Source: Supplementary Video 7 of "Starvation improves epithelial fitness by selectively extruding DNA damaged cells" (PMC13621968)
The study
The authors culture epithelial monolayers, mainly MDCKII dog kidney cells, in complete medium or in HBSS (starvation), film cells leaving the layer by extrusion, and test what autophagy, lysosome and p53 pathways do in it.

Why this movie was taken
It is part of the work following lysosomes directly at high temporal and spatial resolution. MDCKII cells transfected with LAMP1-tdTomato (red; LAMP1 is a lysosomal membrane protein) were starved in HBSS for 1 h before filming. Untransfected neighbours would not be visible. One panel, one fluorescence channel; images every 15 s. The printed clock (h:min:sec) runs from 01:00:00 to 01:30:00, apparently counted from the start of starvation. Scale bar 10 µm. The caption distinguishes pre-extruding from non-extruding cells, but no label in the frames shown says which is which. The same field was filmed again later in starvation for another movie.

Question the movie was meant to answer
Where are LAMP1-labelled structures in starved cells, how do they and the cells carrying them behave over time, and does this differ between cells that will extrude and cells that will not?

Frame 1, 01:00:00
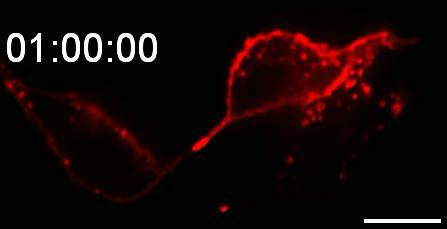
These are MDCKII kidney epithelial cells, which normally form a sheet held together by lateral junctions and can shed individual cells by extrusion while neighbours close the gap. Lysosomes, bounded by LAMP1-bearing membrane, digest endocytosed and autophagic cargo. In other cells, amino acid loss typically inhibits mTORC1, promotes autophagy and draws lysosomes toward the nucleus. The movie asks whether lysosome position and behaviour differ between starved cells that will extrude and those that will stay.

After an hour in HBSS, at least two expressing cells carry LAMP1 along continuous outlines as well as on discrete organelles. The outlines probably include plasma membrane, since overexpressed LAMP1 often travels through the cell surface, although lysosomes packed against the cortex could thicken them. The brighter cell holds many puncta near its border, and its interior is largely dark. Vesicles up to about 1 µm across cluster just beyond its lower edge, at least one with a ring-like rim consistent with LAMP1 on a limiting membrane; these, and the scattered puncta farther out, probably belong to an adjoining expressing cell. The dimmer cell has fewer puncta, also mostly along its edges, but lower expression could explain that. So lysosomes in this plane look peripheral rather than gathered at the cell centre, and nothing yet identifies which cell will extrude.

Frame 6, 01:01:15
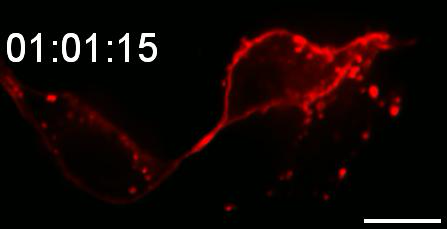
After an hour of starvation, lysosomes are still being moved actively while the cells carrying them hold their shape. In the presumed adjoining cell, LAMP1 vesicles rearrange by a micron or more between 15-s images, too far to follow each one reliably. Some line up in a short file leading away from the bright cell's edge, which suggests transport along a microtubule, with kinesin or dynein as likely motors. A larger vesicle, or a close pair, stays within about 2 µm and alternates between round and elongated, so tethering is possible but fusion is not shown. The dim cell's puncta also shift, several now sitting near the corner facing the bright cell.

The dense LAMP1 patch on the border between the two cells draws out from about 2 to 4 µm, perhaps clustered lysosomes spreading along a narrow process. The bright cell's dark interior is probably nucleus, so my earlier "peripheral" reading may partly reflect exclusion by it. Neither outline rounds up or shrinks, so extrusion has not visibly begun.

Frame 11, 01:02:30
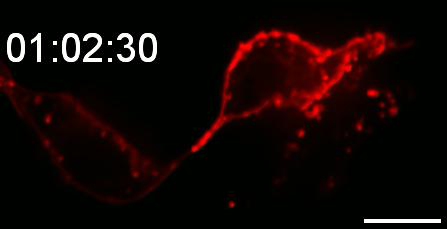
Lysosomes in these starved cells move in a stop-and-go way, as expected when motor-driven runs alternate with tethering. In the dim cell, what is probably one LAMP1 vesicle waits near the upper edge, then jumps about 4 µm in 15 s and continues into the far corner. At roughly 0.3 µm/s, this fits microtubule transport, probably kinesin-driven if plus ends face outward. In the presumed adjoining cell, one vesicle holds its place for about a minute, then vanishes within one interval by moving away or leaving focus. The large vesicle and the isolated lower one barely shift.

The dense border patch now ends abruptly and persists, favouring a stable, LAMP1-rich process of the bright cell over lysosomes merely spreading. At the bright cell's opposite tip, a loop about 2 µm across persists, either folded membrane or an enlarged compartment. Both cells otherwise keep their outlines, with no perinuclear gathering or visible extrusion.

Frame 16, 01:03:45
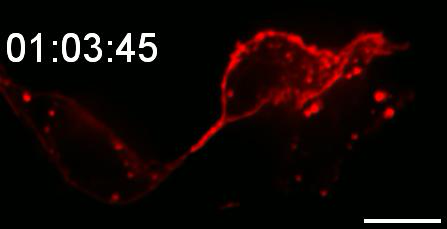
The bright cell's lysosomes now fill more of the cytoplasm between its dark, probably nuclear, region and the border with the adjoining cell. LAMP1 puncta and mesh build up there over about a minute. That could be lysosomes moving in beside the nucleus, or a slight focus shift bringing a lysosome-rich zone into the plane, so it is not yet evidence of starvation-induced gathering.

In the adjoining cell, several small vesicles near the far side give way to two larger bright ones. The dim cell similarly replaces two neighbouring vesicles, about 1.7 µm apart, with one brighter spot in 15 s. Clustering or fusion, both plausible when lysosomes meet autophagosomes, would fit, but neither is resolved. The previously static isolated vesicle stretches into a 2-µm streak, through either tubulation or movement during exposure.

The tip loop I called persistent opens within 45 s, favouring mobile folded membrane. The process between the cells holds, with no visible extrusion.

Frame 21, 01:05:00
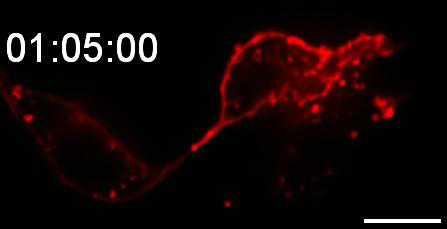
Lysosomes in the presumed adjoining cell regroup without clearly merging. One of the two large LAMP1 bodies on its far side becomes pointed within 15 s, and the site then resolves into several smaller spots that tighten into a clump about 3 µm across. This weakens fusion as the explanation for the earlier enlargement and favours dynamic clusters of tethered vesicles. Tubulation or fission is also possible; in other starved cells, tubules bud from autolysosomes to regenerate lysosomes, but no budding is resolved here.

The bright cell keeps LAMP1-rich cytoplasm beside its dark, probably nuclear region. A dense patch about 2 µm wide builds at the indentation of its upper border, then loosens within about a minute, consistent with transient lysosome crowding or membrane folding. The isolated vesicle's streak becomes a round spot in the same place, so that elongation was brief.

In the dim cell, a punctum near the bright cell waits at least 45 s, then disappears, while brighter puncta appear at the opposite end. Neither cell visibly begins extrusion.

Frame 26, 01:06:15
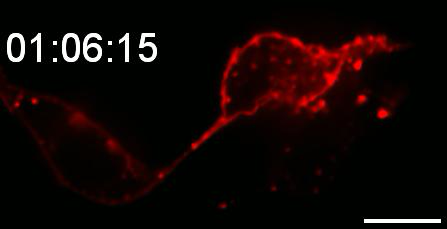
Lysosomes in the presumed adjoining cell keep switching between spread-out and compact arrangements. Beneath the bright cell's tip, LAMP1 forms a streak about 3 µm long, then draws into a rounded body with a short tail within 15 s and stays there for at least 30 s. A tubule retracting would look like this, but so would a row of vesicles bunching together. On the far side, the 3-µm clump separates into two bodies about 3 µm apart, supporting loose tethering over fusion.

The bright cell now shows scattered puncta across much of its formerly dark region. Lysosomes probably lie above or below the nucleus there, through movement or a slight focus change, so this does not establish perinuclear gathering. The patch at its upper indentation, which had re-formed, opens into a loop nearly 2 µm across, either folded membrane or an enlarged compartment.

In the dim cell, a punctum appears at the start of its narrow extension toward the bright cell while lower-edge puncta fade. This cell is also moving: its two long edges have slid together by about 1.5 µm away from the bright cell since 01:00:00, keeping their spacing across its middle. It is therefore being displaced within the sheet, by its own crawling or by neighbours pushing, rather than shrinking, and extrusion has not visibly begun.

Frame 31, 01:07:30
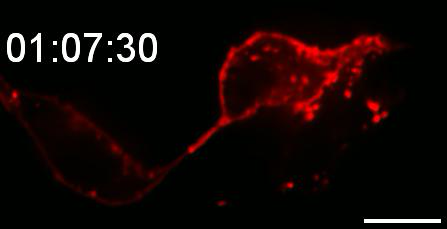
The presumed adjoining cell's lysosomes again show that its large LAMP1 bodies can be assemblies of smaller vesicles. The brighter body on its far side holds together for about 45 s while small puncta gather around it, then gives way within 15 s to several spots across about 3 µm. One interval later these have regrouped into brighter clumps. Such quick reversal fits loose tethering better than stable fusion, although fission is not excluded.

Beneath the bright cell's tip, small puncta appear beside the rounded body, which then becomes a beaded file about 5 µm long leading to a lower vesicle. Vesicles sharing a microtubule would look like this, as would a beaded tubule. Farther out, an arc of puncta appears and largely disappears within 15 s, through fast transport or movement out of the plane.

In the dim cell, one interior vesicle is visible in only a single image, probably while crossing the plane. The cell outlines and the process between them hold, with no visible extrusion or sustained perinuclear gathering.

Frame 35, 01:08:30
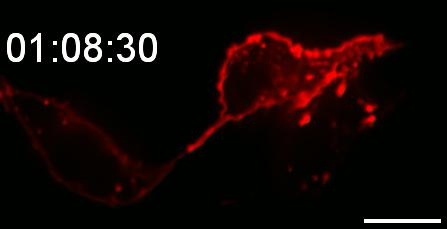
The bright cell's lateral border begins to crinkle while its overall footprint holds. The side facing the dim cell, smooth at first, turns scalloped by 01:08:00 and stays so, while a dense LAMP1 patch persists on the upper shoulder. Slackening of cortical tension or local membrane folding could produce this, as could lysosomes docking against the cortex; a slight focus change is also possible. It is worth following, but it is not extrusion.

In the presumed adjoining cell, a vesicle cluster against the bright cell compacts into one elongated body, then stands clear of the border, supporting its assignment to a separate cell. The beaded file near the tip breaks up, and a body about 2 µm long later sits there, so a stable tubule is unlikely. On the far side, the paired bodies fade as streaks appear beside them, then two compact bodies return within 15 s, consistent with brief directed runs around a tethered cluster.

The isolated vesicle gradually fades, probably leaving focus. In the dim cell, several puncta gather near the lower edge, but only one remains prominent.

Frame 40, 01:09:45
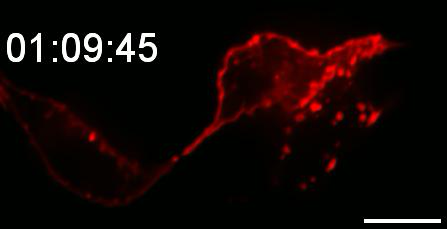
The bright cell's LAMP1 compartments resolve more clearly along its border with the adjoining cell. At 01:09:15 and 01:09:30 one there, about 1.5 µm across, shows a LAMP1 rim around a dark lumen, as expected of an enlarged late endosome, lysosome or autolysosome, though a membrane fold could look similar. Beads crowding the upper indentation thin out, leaving a cleaner notch. The lateral border alternates between smoother and wavy, so the crinkling I described as sustained looks like ordinary cortical fluctuation.

The adjoining cell's far-side bodies join into a V, then separate into three within 15 s, again favouring tethering over fusion. Near the bright cell, a vesicle group stretches into a 3-µm file, recompacts, and later gives way to scattered puncta.

The bright segment of the process reaches 1–2 µm closer to the dim cell, probably through membrane redistribution or slight remodelling. The dim cell's lower punctum disappears as another brightens along its upper edge. Extrusion remains unseen.

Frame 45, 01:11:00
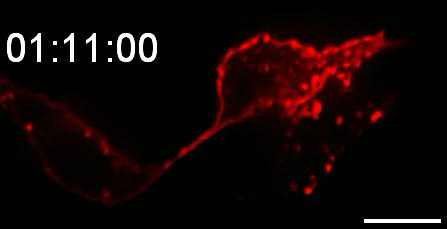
The bright cell's lysosomal compartments keep crowding its border with the adjoining cell, and more appear hollow. A LAMP1 rim around a dark lumen about 1.5 µm wide appears just inside that border at 01:10:30 and lasts at least 15 s. By 01:11:00 another is clear farther along, as puncta fill the cytoplasm below the upper notch. Swollen late endosomes or autolysosomes would look like this, but so would folded border membrane or a gap between clustered vesicles.

The adjoining cell's three far-side bodies draw into one main clump by 01:10:30, which holds through 01:11:00. In one image, a beaded arc about 7 µm long links the border to that clump. A similar arc appeared briefly earlier, so vesicles may share a microtubule route there, though a tubule crossing the plane is possible.

In the dim cell, puncta briefly line the upper edge in a file, then thin out. On the process, a LAMP1 bead leads the bright segment toward that cell at about 1 µm/min, with a second bead behind it. That is far slower than the vesicle run seen earlier, so the beads may be travelling swellings of membrane rather than lysosomes driven steadily by a motor. The dim cell's outlines have by now slid about 2.5 µm away from the bright cell without narrowing across the middle; extrusion is still not visible.

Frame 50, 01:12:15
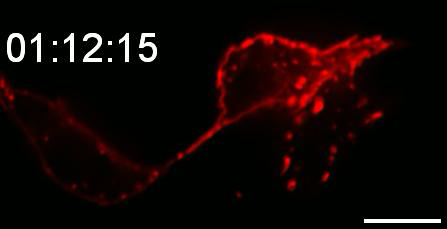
Vesicles in the presumed adjoining cell are lined up by 01:12:15 in two roughly parallel files leading away from the bright cell's border, probably along microtubules. The files may also mark this cell's two side margins. One body stays within about 1 µm for 45 s, then shifts and stretches into a 2-µm streak, again stop-and-go. The large body at the border and the far-side clump hold throughout, making them the most stable structures here; the clump lengthens only at the end.

The bright cell's hollow profiles are gone by 01:11:45, leaving a cleaner border and separate vesicles beside it. They were therefore either passing gaps and folds or compartments that left the plane. Its tip membrane remodels: a projection about 3 µm long forms by 01:11:30, becomes a loop, then a spike again, probably a fold or filopodium-like process.

The dim cell's large lower-edge punctum vanishes within 15 s, and small ones later line that edge. On the process, the leading LAMP1 bead is lost into the dim cell's fainter line by 01:11:45, and the bead about 2 µm behind it becomes the end of the bright segment and keeps edging outward. The segment's end thus steps back without any sign of retraction. Extrusion is still not visible.

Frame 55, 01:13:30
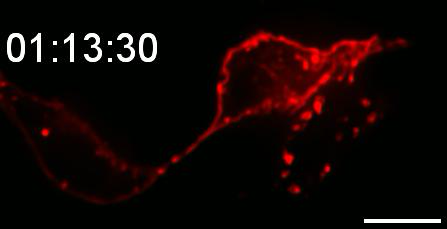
The starved cells' lysosomes keep gathering and dispersing locally while the cells hold their footprints. In the dim cell, two LAMP1 puncta lie side by side at 01:13:00 and give way to one brighter body within 15 s, which persists through 01:13:30. Fusion or tight docking, perhaps of a lysosome with an autophagosome or late endosome, would explain this, though vesicles overlapping in the plane could look the same.

In the bright cell, LAMP1 bodies collect beneath the upper notch from 01:12:30, probably as a local cluster. Its interior haze also rises briefly, so part of this may reflect focus.

In the adjoining cell, the large border body stays put while the vesicle pressed against it separates, leaving a short file leading away from the border, again more like detachment from a tether than fission. The far-side clump I ranked among the most stable structures splits in two, then scatters by 01:13:00, so only the border body keeps that description. No extrusion is visible.

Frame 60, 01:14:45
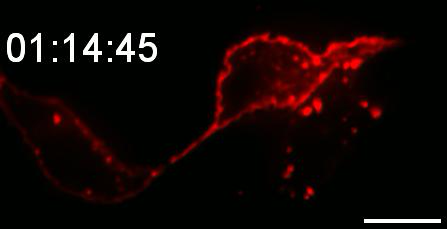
The dim cell's merged-looking LAMP1 body now behaves as one unit: it holds its place until 01:14:15, moves about 2 µm in the next 15 s, then pauses again, slightly elongated. Persisting through a probable motor-driven step favours docking or fusion over the chance overlap I allowed earlier, though the two cannot be told apart here.

The presumed adjoining cell's border body and the vesicle beside it become compact and stay paired, while the rest of their file fades. Deeper vesicles keep dispersing and regrouping. On the far side, bodies gather into a clump with small satellites, then separate into two, again consistent with loose tethering.

The bright cell's outline becomes scalloped along its side and, by 01:14:30, along its upper border too, while the notch sharpens over a persistent LAMP1 cluster. Membrane folding or cortical tension change could cause this, but similar crinkling reversed before. The footprint holds, so extrusion is still not visible.

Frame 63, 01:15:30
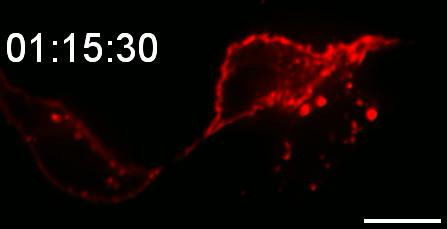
The bright cell's lysosome cluster beneath its upper notch loosens over these 45 s. I called it persistent, and it stays compact until 01:15:15, then gives way to a fine LAMP1 mesh as the notch shallows. The tip also becomes more looped, while the process dims and its base broadens. Lysosomes dispersing locally while the membrane remodels would fit, but so would a slight focus shift, so this does not establish cortical remodelling. Fine regular stripes near the lower border come from image compression and are not membrane folds.

In the adjoining cell, the paired border bodies stay put; one stretches briefly, then rounds again. Elsewhere, far-side bodies form a streak, then a beaded file, consistent with transport along a microtubule. The dim cell's merged-looking body holds its place, while puncta become more evident toward the end facing the process. Neither footprint shrinks, so extrusion is still not visible.

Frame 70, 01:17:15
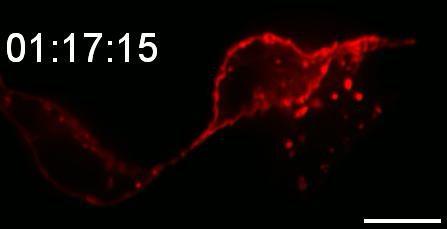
The bright cell's body becomes more sharply set off from its tip. By 01:17:15 its border with the adjoining cell bends inward to meet the upper membrane beside a deeper notch, leaving LAMP1 mesh and a slender projection beyond. Local contraction or membrane folding could do this, or part of the "tip" may belong to the adjoining cell.

In the adjoining cell, one of the paired border bodies stretches into a 2-µm rod through 01:17:00, then shortens as its partner fades, so that long-lived pair is breaking up or leaving the plane. A body near the tip stays for at least 45 s as the far-side one disperses.

The process's forked base closes by 01:16:45, and its LAMP1 line later reaches the dim cell almost continuously, although contact is not established. The dim cell's merged-looking body disappears by 01:16:00. Neither cell visibly extrudes.

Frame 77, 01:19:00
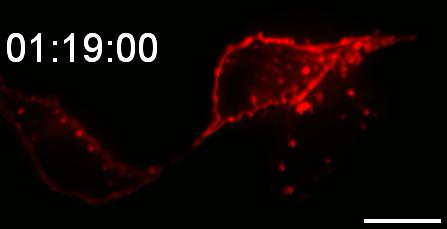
The bright cell's border with the adjoining cell straightens into a taut-looking line by 01:18:00 and stays so through 01:19:00, while the upper notch becomes a shallow slope. Altered junctional tension could do both, but a slightly different plane through a sloping border could too. The notch's sharpening was therefore reversible, and the persistent line makes a true cell-cell interface likelier, with part of the tip mesh beyond it probably belonging to the adjoining cell.

Within the bright cell, haze gives way to discrete LAMP1 puncta spread through the cytoplasm beside that border, again without one perinuclear cluster. In the adjoining cell, the border body shortens and stays docked with a dim neighbour, so I was too quick to call that pair breaking up. Vesicles near the tip regroup as a doublet, then a short file, before dispersing.

The process's line toward the dim cell becomes faint and gapped, weakening the case for continuity. Extrusion is still not visible.

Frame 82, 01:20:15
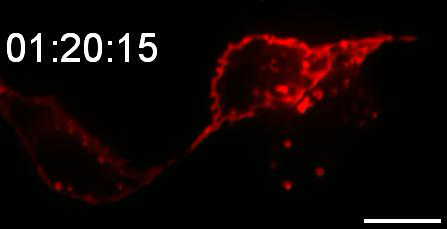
The bright cell's membrane folds inward again beneath the upper notch, making its body look rounder and more set off from the tip. LAMP1 signal thickens there from 01:19:30, and by 01:20:15 it encloses a darker space about 3–4 µm across, bounded by the adjoining-cell border. This could be folded or overlapping membrane between the two cells, perhaps drawn in by local contraction; lined-up lysosomes or a changed plane are also possible. The lateral side becomes scalloped too, so the smooth, taut-looking state in my last note was temporary. The overall footprint holds, and extrusion is not visible.

In the adjoining cell, the border body stays docked while its neighbour brightens into a distinct vesicle. Farther out, vesicles gather into a side-by-side doublet by 01:19:45, which holds for 15 s before appearing as one body. Docking or fusion fits, as does overlap or one leaving focus. In the dim cell, a punctum appears at the lower edge within 15 s and then stays for a minute, suggesting tethering, as upper-edge puncta fade.

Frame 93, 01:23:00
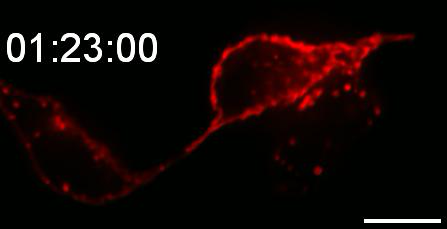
The enclosed space between the bright cell's body and its tip collapses by 01:21:15, giving way to LAMP1 mesh and puncta, so it was transient folding or a focus effect rather than a lasting compartment. The border with the adjoining cell reads as a line again by 01:22:00, and the scalloped lateral side smooths by 01:23:00. Such reversals suggest membrane and cortex fluctuating without net contraction. At 01:22:15, in one image, three LAMP1 rims about 1.5 µm across surround dark lumens in this cell: one at the upper membrane, one near the adjoining-cell border and one by the lateral side. Swollen late endosomes or autolysosomes would look like this, as would small membrane folds.

In the adjoining cell, one deep vesicle barely moves throughout, probably tethered, while its neighbour shifts, dims and is almost gone by 01:22:30. The border body stays docked but looks beaded at the end. At 01:22:00 puncta flank a dark region about 9 µm wide, possibly this cell's nucleus; the earlier parallel files may therefore have been vesicles confined between it and the cell's side margins.

Puncta become commoner in the dim cell's far end, and a cluster about 2 µm across appears by its upper edge at 01:23:00, through lysosome gathering or a slight focus change. The process again looks nearly continuous. Extrusion is not visible.

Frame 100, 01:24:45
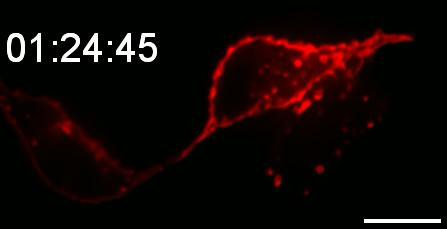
Some of the bright cell's lysosomes are now probably tethered. One LAMP1 body about 1 µm across appears beneath its upper membrane by 01:23:30 and barely moves through 01:24:45, while smaller puncta beside the border keep rearranging.

In the adjoining cell, vesicles again form short files on both sides of the dark region, as expected if their routes run between a nucleus and the side margins. The near-side file fades as vesicles collect at its outer end by 01:24:15, as outward transport would produce. The deep vesicle and docked border body stay put, so mobile and anchored lysosomes coexist. Near the tip, a short streak lengthens from about 1 to 3 µm over 30 s and becomes a thin curved line. It could be a LAMP1 tubule drawn out by a motor, although a membrane fold would look similar.

The dim cell loses most discrete puncta, including its lower-edge one, probably partly through defocus or bleaching. Its upper cluster fades, then brightens again. Neither cell visibly extrudes.

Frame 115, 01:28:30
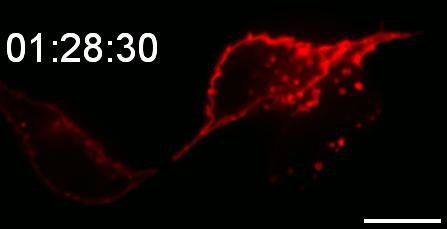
Anchored and mobile lysosomes still coexist after nearly 90 minutes of starvation. The bright cell's tethered-looking LAMP1 body is alternately distinct and merged with the upper membrane patch, so it may be docking within about a micron rather than fixed. Parallel streaks near the border at 01:26:00 become round puncta by 01:26:30, suggesting brief runs along aligned microtubules; the adjoining cell's deep vesicle stays round, arguing against whole-sample motion.

In that cell, the docked border body rounds up by 01:26:30, then becomes a curved beaded chain, consistent with clustered vesicles rearranging. Vesicles collect beneath the tip by 01:28:00. The thin line I suggested might be a lysosomal tubule is rooted in the tip membrane and shortens to a stub by 01:27:15, making a membrane fold or retracting protrusion likelier.

The process shows a gap of about 2 µm from 01:27:15 onward, through thinning, separation or leaving focus. The bright cell's side is scalloped again, but neither footprint shrinks, so extrusion remains unseen.

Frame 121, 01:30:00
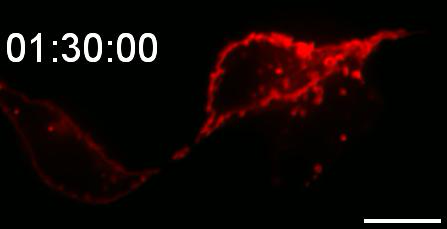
By the end of this half hour, the LAMP1 line of the process between the two outlined cells is discontinuous. It nearly spans the gap at 01:29:30, then by 01:30:00 leaves an isolated segment about 2 µm long beyond a frayed base. Beading and thinning of a membrane tether would look like this, but dipping out of focus would too, and earlier gaps closed.

In the adjoining cell, vesicles step outward along the far margin, and a thin beaded line links them to the tip at 01:29:30. This is the third such arc, which strengthens the case for a shared route, perhaps microtubules running near the cell's edge. One border body separates, brightens, then fades, while the deep vesicle stays anchored. At the tip end of the border, a bright spot gives way to a LAMP1 rim about 1.3 µm across that lasts at least 15 s, another candidate for a swollen lysosome or autolysosome.

Puncta return in the dim cell, so I gave bleaching too much weight. That cell now lies about 3.5 µm farther from the bright cell than at 01:00:00, having almost stopped moving. No cell visibly extrudes, and no sustained perinuclear gathering emerges, so this movie alone cannot tell extruding from staying cells.

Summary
LAMP1 marks late endosomes and lysosomes, which in cells generally pause on tethers, for example to the ER (PMC8316374), between motor-driven runs. After 1 h in HBSS, two outlined cells carry LAMP1 in puncta and along their borders, the latter probably including plasma membrane, through which new LAMP1 passes in HeLa cells (PMC13193097). An adjoining cell shows mainly vesicles, which move, pause and regroup within 15–30 s and keep near its margins, around a dark centre that may be its nucleus. In the dim cell, one probable vesicle moves at about 0.3 µm/s just before 01:02:00. Other bodies stay docked for minutes. Many apparent mergers reverse, favouring clustering over fusion. In the bright cell, lysosomes occupy mainly the cytoplasm between its dark, probably nuclear, region and its tip, and its membrane repeatedly crinkles and smooths. The sheet also rearranges. The dim cell slides about 3.5 µm away from the bright cell, mostly in the first 15 min, keeping its width across the middle. The bright cell's facing side shifts 2–3 µm the same way, so the space between them, occupied by unlabelled cells, widens from about 17 to 20 µm. Neither cell shrinks.

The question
The movie answers this partly. LAMP1 vesicles lie along the dim cell's edges, on the tip side of the bright cell's presumed nucleus, and around the adjoining cell's margins, where about two-thirds lie within 1.5 µm of the border (half would if spread evenly). That border was drawn from a later membrane-dye image, so the figure is approximate. Vesicles stay mobile, with some anchored, in all three cells. None shows the loss of peripheral lysosomes that amino acid starvation causes in U2OS cells after 4 h (PMC7078236). No cell leaves here, but the paper's later movie of this field supplies the fates: the dim cell rounds up near 03:25 and collapses by 03:35, the bright cell rounds and contracts between 03:45 and 04:00, and the adjoining cell is still in place at 04:00. So the two cells with continuous LAMP1 outlines are the ones that extrude, and the one with only vesicles stays, about two hours before anything is visible. With three cells, and expression level unmatched, this is an association. Peripheral lysosomes and vesicle mobility do not separate the fates here.

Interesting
1. LAMP1-rich outlines mark the two cells that will extrude. Lysosomal exocytosis could put LAMP1 on the surface, but so could stronger overexpression, which might itself stress the cells. The difference is clear, its cause uncertain. Antibody to LAMP1's lumenal domain on unpermeabilised cells, fed and starved, with endogenous LAMP1 as a control, would test it.

2. Hollow LAMP1 profiles about 1.5 µm across come and go in the bright cell or at its border (01:09:15, 01:11:00, 01:22:15, 01:29:45). In the later movie, clear rings about 2 µm across appear in the bright cell from 02:00 and in the dim cell by 02:30, and I see none so large well inside the adjoining cell. Lysosomes may swell before extrusion; the early profiles could still be folds. Lumenal dextran, pH and LC3 reporters in z-stacks would test this.

3. The process linking the outlined cells carries LAMP1 beads toward the dim cell at about 1 µm/min (01:09:00 to 01:13:00), then thins and gaps. Yet its line is nearly continuous at 02:00 and the membrane dye follows a cell border there, so it is probably a thin extension running between unlabelled neighbours, and the gap at 01:30:00 was not a lasting break. Membrane and junction markers in z-stacks would show whether two extensions meet there.

